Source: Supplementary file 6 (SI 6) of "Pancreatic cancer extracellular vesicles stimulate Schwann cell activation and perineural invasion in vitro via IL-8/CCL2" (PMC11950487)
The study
The authors collect extracellular vesicles (EVs) from serum-free medium conditioned for 24 h by human cell lines, PANC-1 (pancreatic ductal carcinoma) or hTERT-HPNE (non-cancerous pancreatic duct epithelium), and test how these vesicles affect human Schwann-like cells and cancer cell invasion in nerve-matrix hydrogels.

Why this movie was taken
It is one of six recordings (SI 1-6) cited for NanoSight NS300 nanoparticle tracking, used to characterise the EV samples. EVs were isolated by ultracentrifugation, molecular weight filtration or the ExoQuick Ultra kit. Which cell line and isolation method this file shows is not stated. No cells are filmed: a diluted EV sample passes through the instrument under continuous syringe flow, and particles in suspension appear as bright spots on a dark field. No fluorescent marker is mentioned. Single panel, greyscale, no printed clock or scale bar. Each reading lasted 30-60 s, with five technical replicates per sample; the frame interval is not given.

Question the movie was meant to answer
How many particles are in the sample, and what does their appearance and motion indicate about their size?

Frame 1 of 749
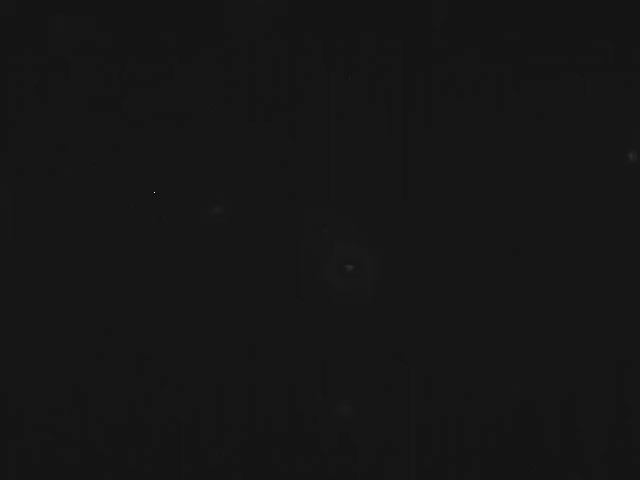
Human pancreatic duct cells, either PANC-1 cancer cells or non-cancerous HPNE cells, shed the vesicles this sample is meant to contain. From other work, cells release such lipid-bound packets of protein and RNA either when multivesicular endosomes fuse with the plasma membrane (exosomes) or when the membrane itself buds outward. Serum-free medium limits contamination by serum vesicles and lipoproteins, but with no marker, a protein aggregate would scatter light much as a vesicle does.

In suspension, water molecules constantly jostle each vesicle. Smaller particles diffuse faster, so their random motion, once the syringe-driven drift is subtracted, gives a hydrodynamic diameter, and counting them in a known volume gives concentration. Scattering rises very steeply with size, so brightness is a rough second clue, also affected by refractive index and focus, and the smallest vesicles may go undetected.

At this moment the suspension is sparse: only four or five particles scatter visibly, one compact and brighter near mid-field, the others faint and diffuse, probably smaller or out of focus. The tiny isolated sharp point is more likely a camera pixel than a vesicle, which its failure to move would confirm. Size cannot be judged until the particles move.

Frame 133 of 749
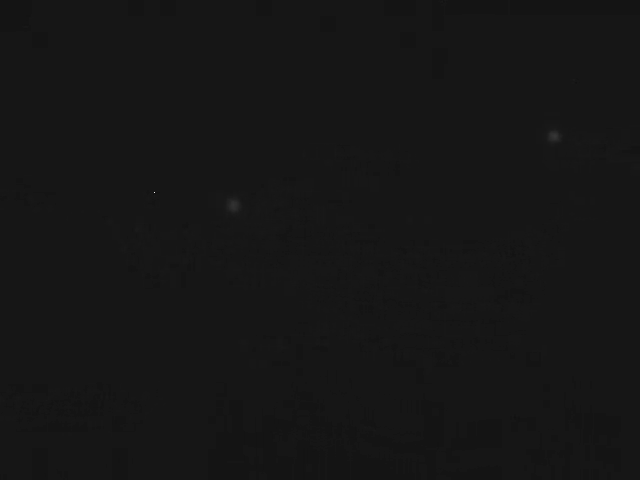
The syringe flow is now carrying the vesicle-sized particles through the chamber, all in the same direction, so each one is counted only briefly. The faint particle first seen at the right edge crosses nearly half the field in about sixty frames before it fades, with others advancing at similar or somewhat slower rates. Across the flow, neighbours stray in opposite directions, as expected if Brownian motion is superimposed on the drift. That sideways component carries the size information, but two or three short tracks are too few for a diameter.

One newcomer scatters far more light than the rest, so it is probably a larger vesicle, a cluster or a protein aggregate. Its light output jumps up and down two- to fourfold within a few frames, which suits an irregular particle turning in suspension. About forty frames after entering it collapses within roughly four frames, then drifts on along the same path as a very faint spot that briefly brightens again before it is lost. It may have turned to scatter less, or slipped out of the laser sheet; a neighbour does not dim with it, so the laser did not fail. Only two particles are clear now, against several midway: in so dilute a sample, counts swing by chance, hence replicate readings.

The sharp point never moves, confirming a camera pixel rather than a suspended particle.

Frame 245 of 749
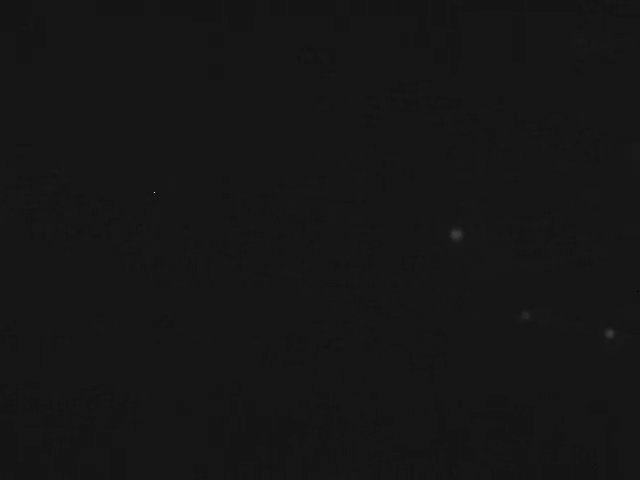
The sample has completely renewed itself. One earlier particle spreads into a dim, ringed spot and fades close to the downstream edge, and the other dims away near mid-field without reaching it, so diffusion in depth probably carried both out of the thin illuminated layer before the flow swept them out. The three vesicle-sized particles now in the upstream part of the field are all new: the leading one entered at the upstream edge some forty frames ago, and the other two followed it.

Two particles scatter moderately and one weakly. The weak one may be a smaller vesicle or one nearer the edge of focus. None matches the strong scatterer seen earlier, so large vesicles or aggregates may be uncommon here.

Going from two to three is within counting chance. In general, tracking aims for about 20-60 particles per field (PMC3760643), so this sparse sample gives weak statistics; dilution or poor recovery could explain it as readily as low secretion.

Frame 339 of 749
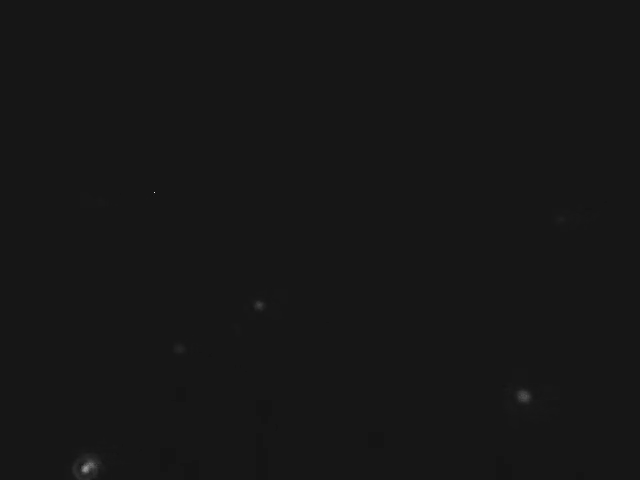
Brownian motion and drift can now be separated: the two moderate and one weak scatterers seen last time all travel downstream at broadly similar average rates, while each wanders sideways irregularly. The weak one makes large sideways excursions, as expected of a small vesicle, but the leading moderate one wanders about as far, so brightness alone does not rank these particles by size.

Vesicles also move in depth. One newcomer fades out mid-field and the leading particle nearly vanishes downstream. Another dims and recovers several times within a few frames while keeping its path, which is too fast and too often for focus alone; its scattering probably changes as it turns. Dimness here therefore reports focus, illumination and orientation, not only size.

A second strong scatterer enters at the field's side edge, so such particles are less exceptional than I suggested. Its diffraction rings reflect strong scattering, slightly out of focus. Its light swings several-fold within a few frames while the rings keep much the same width, and its core now looks two-lobed, so a tumbling cluster or aggregate is likely. It drifts more slowly, probably in a slower layer of flow, since carriage by flow hardly depends on particle size.

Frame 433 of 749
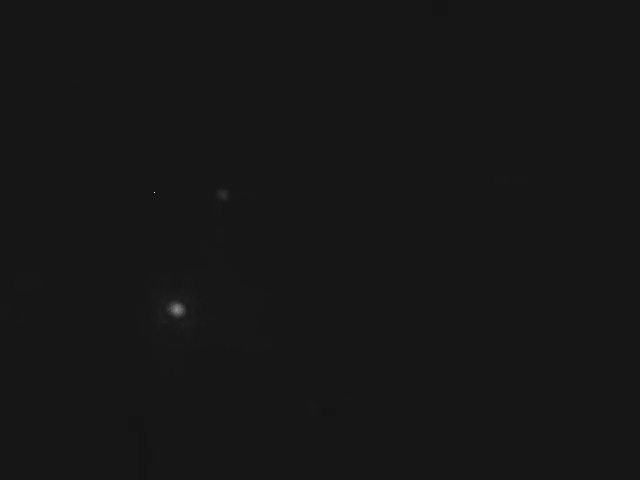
The flow is flushing the sample faster than detectable particles replace it. The strong scatterer and two vesicle-sized ones leave downstream, and one very faint newcomer fades near the upstream edge, leaving two clear particles. Three of the four tracked vesicle-sized particles speed up about a third of the way through, and the two that survive then nearly stall together for a few frames while the ones farther downstream keep going. Flow that varies with time and place probably adds to Brownian motion, so drift must be corrected locally.

The brighter survivor intensifies, probably on approaching best focus, and its brightness then fluctuates. It strays sideways in one direction for about two-thirds of the interval, then holds level. Its fainter neighbour takes the more uneven downstream steps, as a smaller vesicle should, although a dim spot is also located less precisely.

The strong scatterer alternates repeatedly between a bright, symmetric, ringed core and a dimmer, two-lobed or elongated one whose axis changes direction, all within a few frames. The rings stay about the same width throughout, so a change of focus is a poor explanation. Sideways it also steps less than the vesicle-sized particles do. Together these favour a large tumbling cluster or aggregate.

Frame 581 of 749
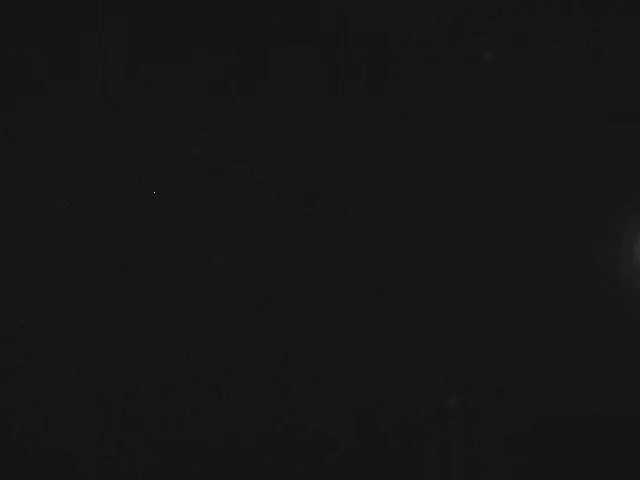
The flow has replaced the vesicle-sized particles in view. Both survivors moved downstream and left, the brighter one first; over their shared passage it ran faster than the fainter one, about one and a half times as far in forty frames, after the two had kept level at first. A lead that opens only later suits Brownian steps added to slightly unequal flow layers. Both strayed sideways in the same direction, which hints at a slight cross-current, though two particles could agree by chance.

A broad, diffuse glow then entered at the upstream corner and slid along the field's side edge, brightening and dimming on the way, before fading. It moved with the flow, so it was probably a third strong scatterer whose core stayed just outside the field.

Two very faint particles now lie in the upstream half, far apart across the flow. They may be small vesicles or larger ones away from best focus. Their arrival suggests that the earlier net loss was a counting fluctuation rather than a lasting decline.

Another broad glow with a faint curved band sits at the upstream edge, probably a fourth strong scatterer. Its spread reports optics, not diameter, and it could be a large vesicle, aggregate or other debris; its motion is not yet known.

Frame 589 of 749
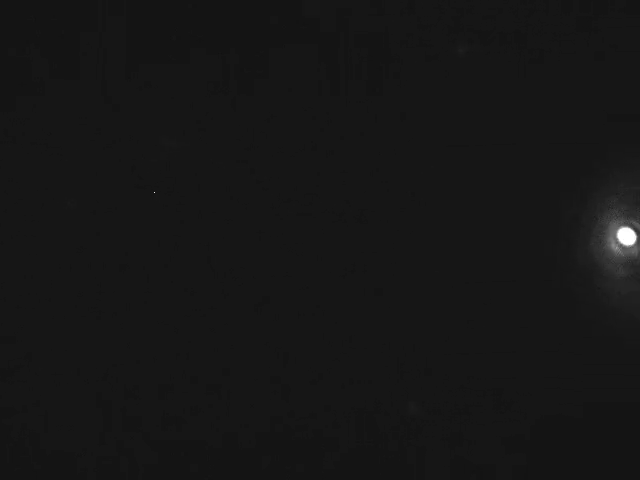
The flow has carried a very strong scatterer into the chamber's field, and its motion now shows that it is a suspended particle, not a fixed glow. Its core emerges from behind the upstream edge and advances at a rate similar to the faint particles, as expected if flow carries large and small alike. Light scattering rises so steeply with size that this is probably a large vesicle, an aggregate or debris. Its core saturates the camera, so its apparent width and slightly oval outline give neither diameter nor shape. I called it well out of focus, but the earlier glow was mostly the outer halo of a core still out of view.

The two faint particles also move downstream, one about one and a half times as far as the other, and stray in opposite sideways directions, which fits Brownian motion rather than a shared cross-current. Both dim, probably leaving best focus. So bright a halo could hide small vesicles nearby and bias the count.

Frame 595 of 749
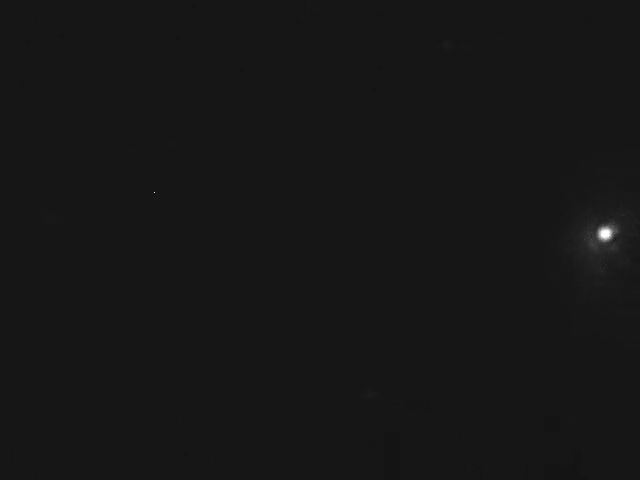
The very strong scatterer's light output rises and falls as the flow carries it in: its core shrinks, brightens again, then dims, all within a few frames. A back-and-forth trip through focus that fast is unlikely for so large a particle. Irregular clusters scatter differently as they rotate, so this is probably a tumbling aggregate or irregular debris, although uneven illumination remains possible. The two upstream faint particles show no matching swing, which argues against a change in laser power.

Carriage varies more than I suggested last time: the faster faint particle advances nearly three times as far as the slower one and twice as far as the strong scatterer. Different flow layers plus Brownian steps probably explain this, not size. Both faint particles now stray sideways together, while an extremely faint third one, far downstream and ring-like, strays the opposite way, again fitting Brownian motion. Dim, defocused vesicles like this could escape detection, so the count may run low.

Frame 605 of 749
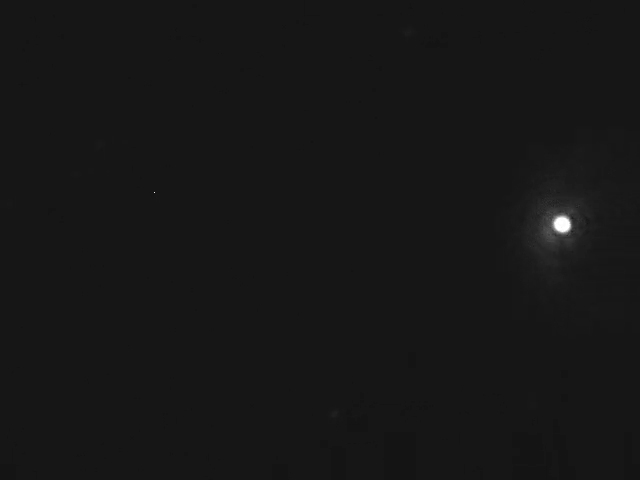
The suspended particles now travel downstream at nearly the same average rate: the very strong scatterer advances slightly farther than either upstream faint particle. The almost threefold difference reported last time has gone, so I gave flow layers too much weight. Brownian steps probably caused much of it, since random steps partly average out over a longer interval. Sideways, the faint particles stray in opposite directions and farther than the strong scatterer, as expected if they are smaller vesicles, though three short tracks give no diameter.

The strong scatterer brightens, dims sharply, then saturates the camera again, and its halo weakens with its core. The faint particles show no matching dip. This second swing strengthens the case for an irregular aggregate or debris turning in suspension, although local illumination could still contribute. A large, smooth, round vesicle should scatter more steadily. If protein aggregates do persist in the preparation, particle counts would not equal vesicle counts.

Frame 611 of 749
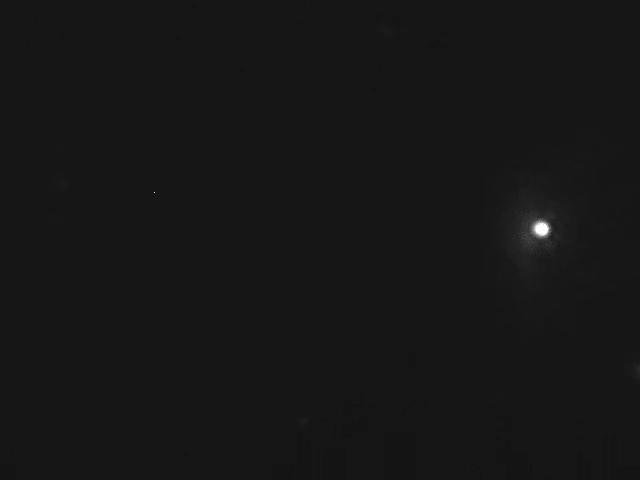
The very strong scatterer's light output swings a third time: it stays saturated at first, drops sharply within one frame, then largely recovers, while the faint particles show no matching dip. This strengthens the case for an irregular aggregate or debris turning in suspension, since submicrometre particles generally reorient by rotational diffusion within about a tenth of a second. A smooth vesicle should not flicker like this.

The strong scatterer and both upstream faint particles move little at first, then take larger downstream steps together, so uneven syringe delivery is again likely, although irregular frame timing could look the same. One faint particle ends up travelling about one and a half times as far as the other two, probably through Brownian steps.

That faster particle and the strong scatterer stray the same way sideways, the other hardly at all. The faint spot far downstream now cannot be securely matched to the earlier ring-like particle, so its track should not count. Another faint particle enters at the upstream edge, continuing the slow renewal.

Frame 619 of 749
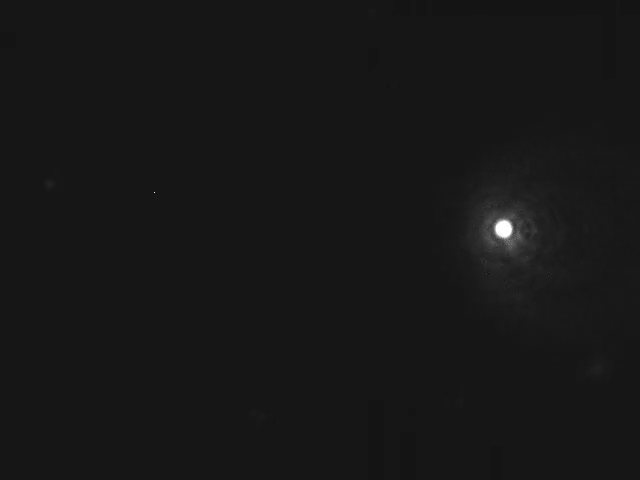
The very strong scatterer keeps flickering as the flow carries it downstream: it stays saturated, dims sharply within one frame, then recovers its widest halo yet. The faint particles do not dim with it, so a rotating aggregate or irregular debris remains the best reading, and that halo could now mask vesicles nearby.

The lower faint particle advances slightly farther than the strong scatterer and the new upstream arrival, while the upper faint one and the far-downstream one cover only about a third as far. The upper one strays sideways even more than it moves downstream, whereas the strong scatterer hardly deviates; this fits a small vesicle's stronger Brownian motion, with slower flow layers again possible.

Several particles move nearly as far in one frame as over three others, so irregular frame timing now competes more strongly with uneven syringe delivery.

Vesicles probably also enter focus from depth: the far-downstream one sharpens, and an extremely faint particle appears inside the upstream half rather than at its edge.

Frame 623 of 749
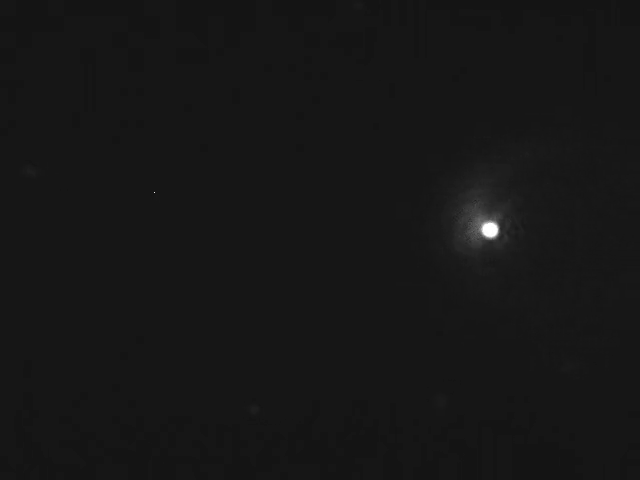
Brownian motion now clearly competes with the flow. The lower faint particle moves downstream at first, then slips slightly upstream while every other particle goes on being carried down. Slow flow layers alone would not reverse it, so random jostling of a small vesicle is likely, although its blurred starting outline makes the step uncertain. The particle nearest the upstream edge advances about twice as far as the very strong scatterer, which again hardly strays sideways.

The strong scatterer, probably the steadiest drift gauge, covers about three times the distance in the last three frames as in the first one. I therefore gave irregular frame timing too much weight.

The strong scatterer stays saturated, but its halo weakens and becomes lopsided, brighter on the downstream side. Changing scatter direction fits a rotating aggregate or debris, though defocus could contribute. Meanwhile the upstream arrival nearly fades as the lower particle sharpens; these opposite changes suggest movement in depth, not a laser change.

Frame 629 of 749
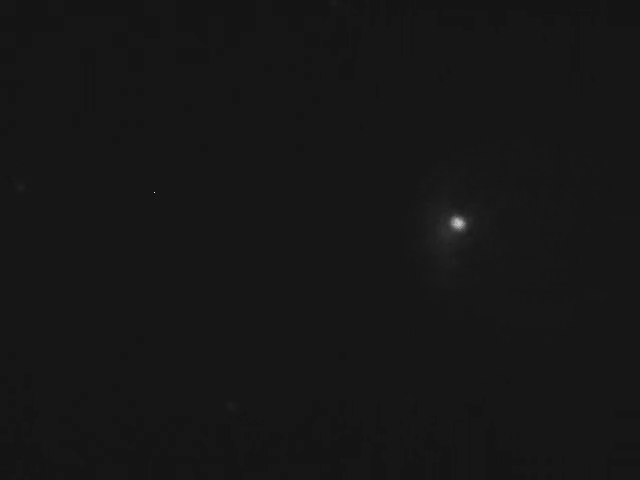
The very strong scatterer goes through two more cycles of flickering as the flow carries it on: its core dims sharply, saturates again, then dims to a slightly oval spot. Its halo, earlier skewed downstream and to one side, ends skewed downstream and to the other side. A changing scatter direction is what a rotating aggregate or irregular debris should produce, so that reading gains support.

Brownian motion shows most clearly in the far-downstream faint particle, which drifts downstream, then steps slightly upstream and far sideways, while the strong scatterer, lower and upper faint particles take their longest downstream steps. Afterwards all four hold position, though small vesicles should keep jostling; a repeated frame is likely, so I dismissed irregular timing too soon.

The strong scatterer now strays sideways too, although a shifting scatter pattern could displace its apparent centre. The two faintest upstream particles vanish, probably leaving focus, again lowering the detectable count.

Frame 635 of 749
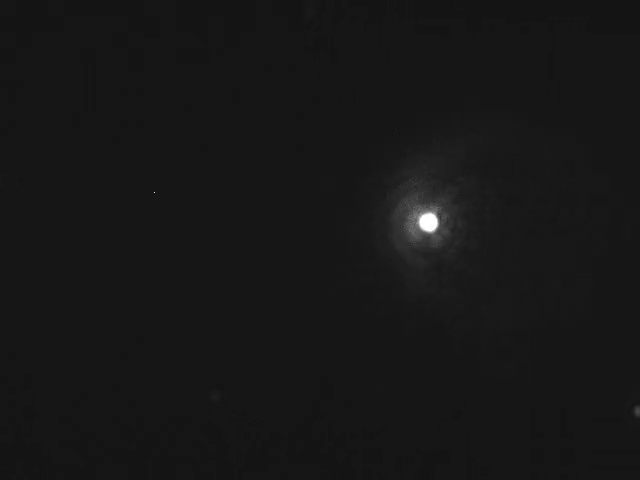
The flow renews the suspension: the far-downstream faint particle leaves the field, and a moderate scatterer enters at the upstream edge, probably another vesicle-sized particle. Brownian motion persists on top of this carriage. The upper and lower faint particles stray toward each other across the flow, mostly early on, while the very strong scatterer barely deviates. Later the lower one nearly stalls as the upper one takes its longest downstream step, so a shared change in pumping cannot explain both. This fits vesicles smaller than the strong scatterer, though two short tracks give no diameter.

The strong scatterer stays unsaturated at first, brightens slightly, then saturates again with a broad halo; the faint particles show no matching surge. A slowly turning aggregate or debris remains likely. However, its halo again favours the downstream side, as in the last two notes, so I overstated its skew as evidence of rotation: fixed optics or illumination could contribute.

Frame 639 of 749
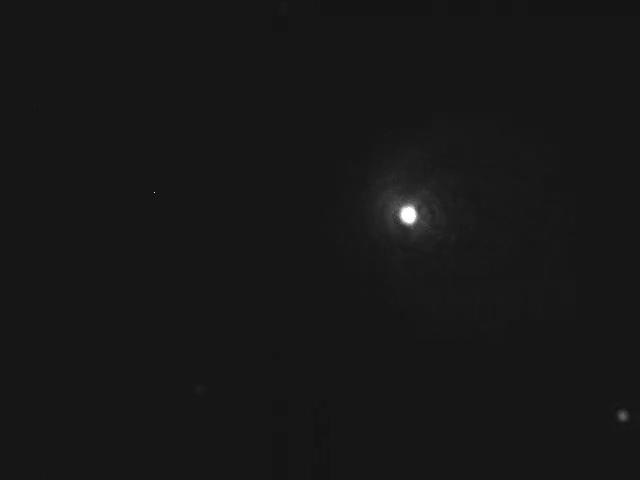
The flow carries all four tracked particles downstream, while Brownian motion still separates their paths. The upper faint particle advances nearly twice as far as the lower one. The lower one takes a long first step and then almost stalls, while the upper one continues. Each particle moves about as far in the first frame as over the next three, or not much less, so uneven pumping or irregular frame timing adds to the random steps.

The very strong scatterer strays sideways about as far as the faint particles this time. Over its whole passage so far, though, its mean-square sideways wander over eight frames is about a third to a quarter of theirs, so it still looks several times larger, within the wide error of such short tracks. Its halo swings across the flow the same way, so changing scatter may displace its apparent centre.

That swing favours rotation of an aggregate or debris, while the persistent downstream skew favours fixed optics. The moderate newcomer, now fully in view, dims and recovers alongside the strong scatterer. The faint ones show no clear dip, but a brief change in illumination remains possible.

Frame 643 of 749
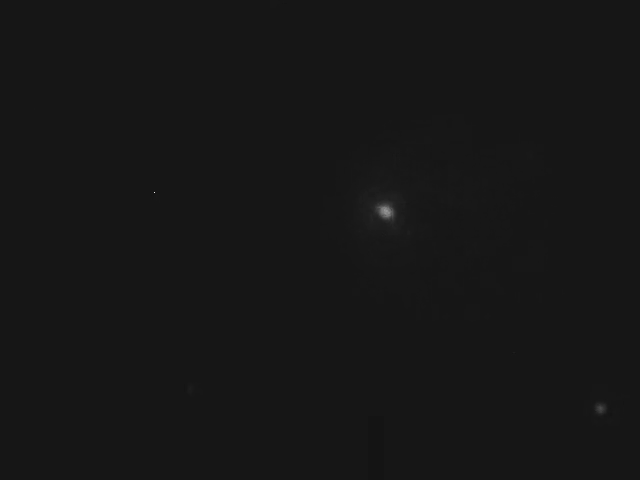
The very strong scatterer dims sharply again while still carried downstream: its core stays saturated until the last frame, then drops within that one frame to a small, oblique, slightly angular spot as its halo nearly disappears. The moderate newcomer does the opposite, dimming while the strong one is saturated and partly recovering by the time it has collapsed. This weakens the shared illumination dip I raised last time and again favours a rotating aggregate or irregular debris. The oblique outline fits that reading, but optics could produce it and it does not give a true shape.

Both brighter particles advance equally far overall, while the lower faint one covers less than half that distance, probably through Brownian steps, a slower layer, or both. The newcomer takes nearly all its sideways movement early on, as jostling of a vesicle-sized particle could do; the strong scatterer strays less. The upper faint particle can no longer be followed beside the field's edge, so it may have left or defocused, lowering the detectable count.

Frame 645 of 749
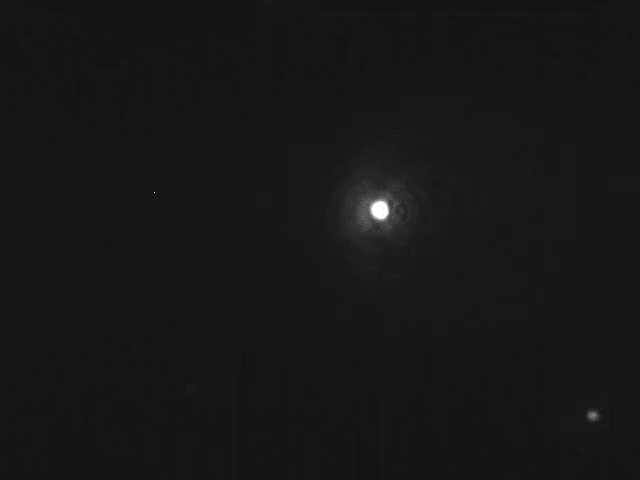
The very strong scatterer recovers at once from its collapse: its small, oblique spot becomes a round, saturated core again. The moderate newcomer also more than doubles its light output, so brighter illumination cannot be excluded from this moment alone. The lower faint particle hardly changes, however, and the two brighter ones swung in opposite senses just before, so a rotating aggregate or irregular debris still fits the strong scatterer best. The rebuilt halo is again brighter on its downstream side, as fixed optics would also produce, and the round core reflects saturation rather than a change of shape.

Brownian motion again sets the vesicle-sized particles apart from the shared carriage. The newcomer steps almost as far sideways as downstream, the strong scatterer drifts mostly downstream with a slight opposite deviation, and the dim lower particle barely moves. That stall may combine jostling with slower flow, but so short a view gives no diameter.

An extremely faint smudge at the field's side edge, near the upper particle's last position, suggests it may have defocused rather than left.

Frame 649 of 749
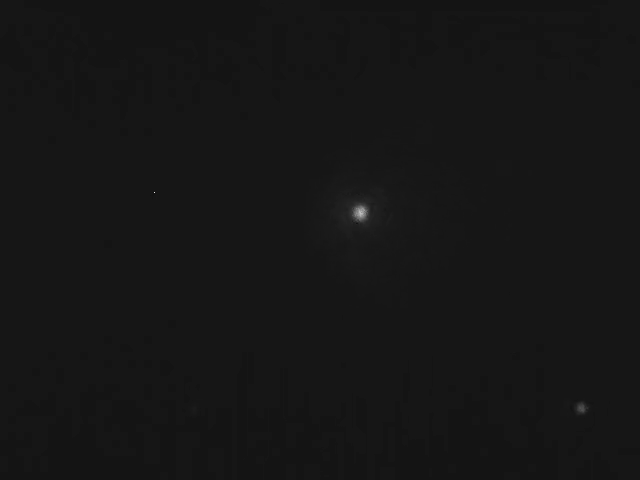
The very strong scatterer keeps changing how much light it sends out as the flow carries it downstream. It stays saturated at first, with a broader halo, then loses most of its core brightness and halo within one frame. The moderate newcomer dims earlier, while the strong one is still saturated, and does not share the collapse, so a laser change remains unlikely and a rotating aggregate or irregular debris still fits best. The collapsed core is nearly round this time, so the oblique outline I noted earlier is weak evidence for an irregular shape.

Brownian motion still competes with carriage. The strong scatterer travels almost twice as far downstream as the newcomer, and the two stray in opposite sideways directions. The lower faint particle, if the barely visible spot is still it, shifts far sideways and slightly upstream, as a small vesicle could. It has nearly left detection, and the side-edge smudge is gone.

Finally, both brighter particles stop together with unchanged brightness, probably a repeated frame.

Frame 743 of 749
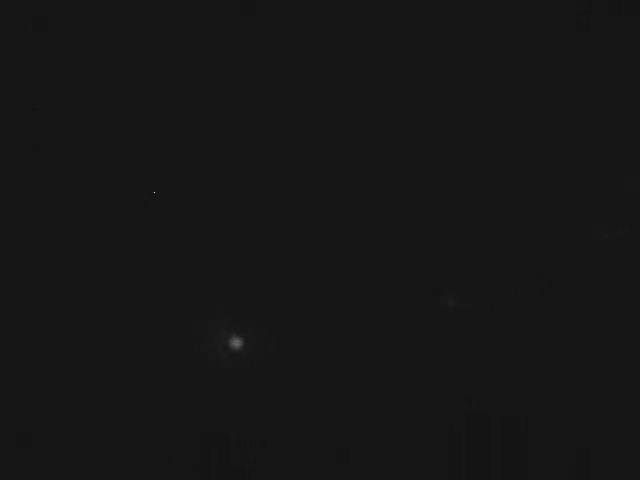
The flow carries the two brighter particles downstream at almost the same long-run rate: the moderate newcomer follows the very strong scatterer at a nearly constant distance while both remain clear. The twofold difference in my last note was therefore mostly short-term, probably from Brownian steps, and these two probably share similar flow layers. Once, for a few frames, the strong one nearly stops as the newcomer slips slightly upstream, so the flow itself probably stalled briefly. Both also stray in the same sideways direction, but the newcomer's shift later slows and stops as a faint arrival strays the other way, so a steady cross-current is unlikely.

The strong scatterer flickers on, saturating several more times, then drops about fivefold within one or two frames and never saturates again. It goes on fluctuating at the lower level, nearly disappears well inside the field, and ends as at most a faint smudge near the downstream edge. Rotation could produce the dips, but this lasting decline without broadening suggests it also left the illuminated layer. The newcomer flickers two- to threefold too, out of step with the strong one, and is brighter on average later, so laser changes do not explain either.

Two very faint particles, possibly small or defocused vesicles, now occupy the upstream half. The final view again holds too few particles for a reliable concentration.

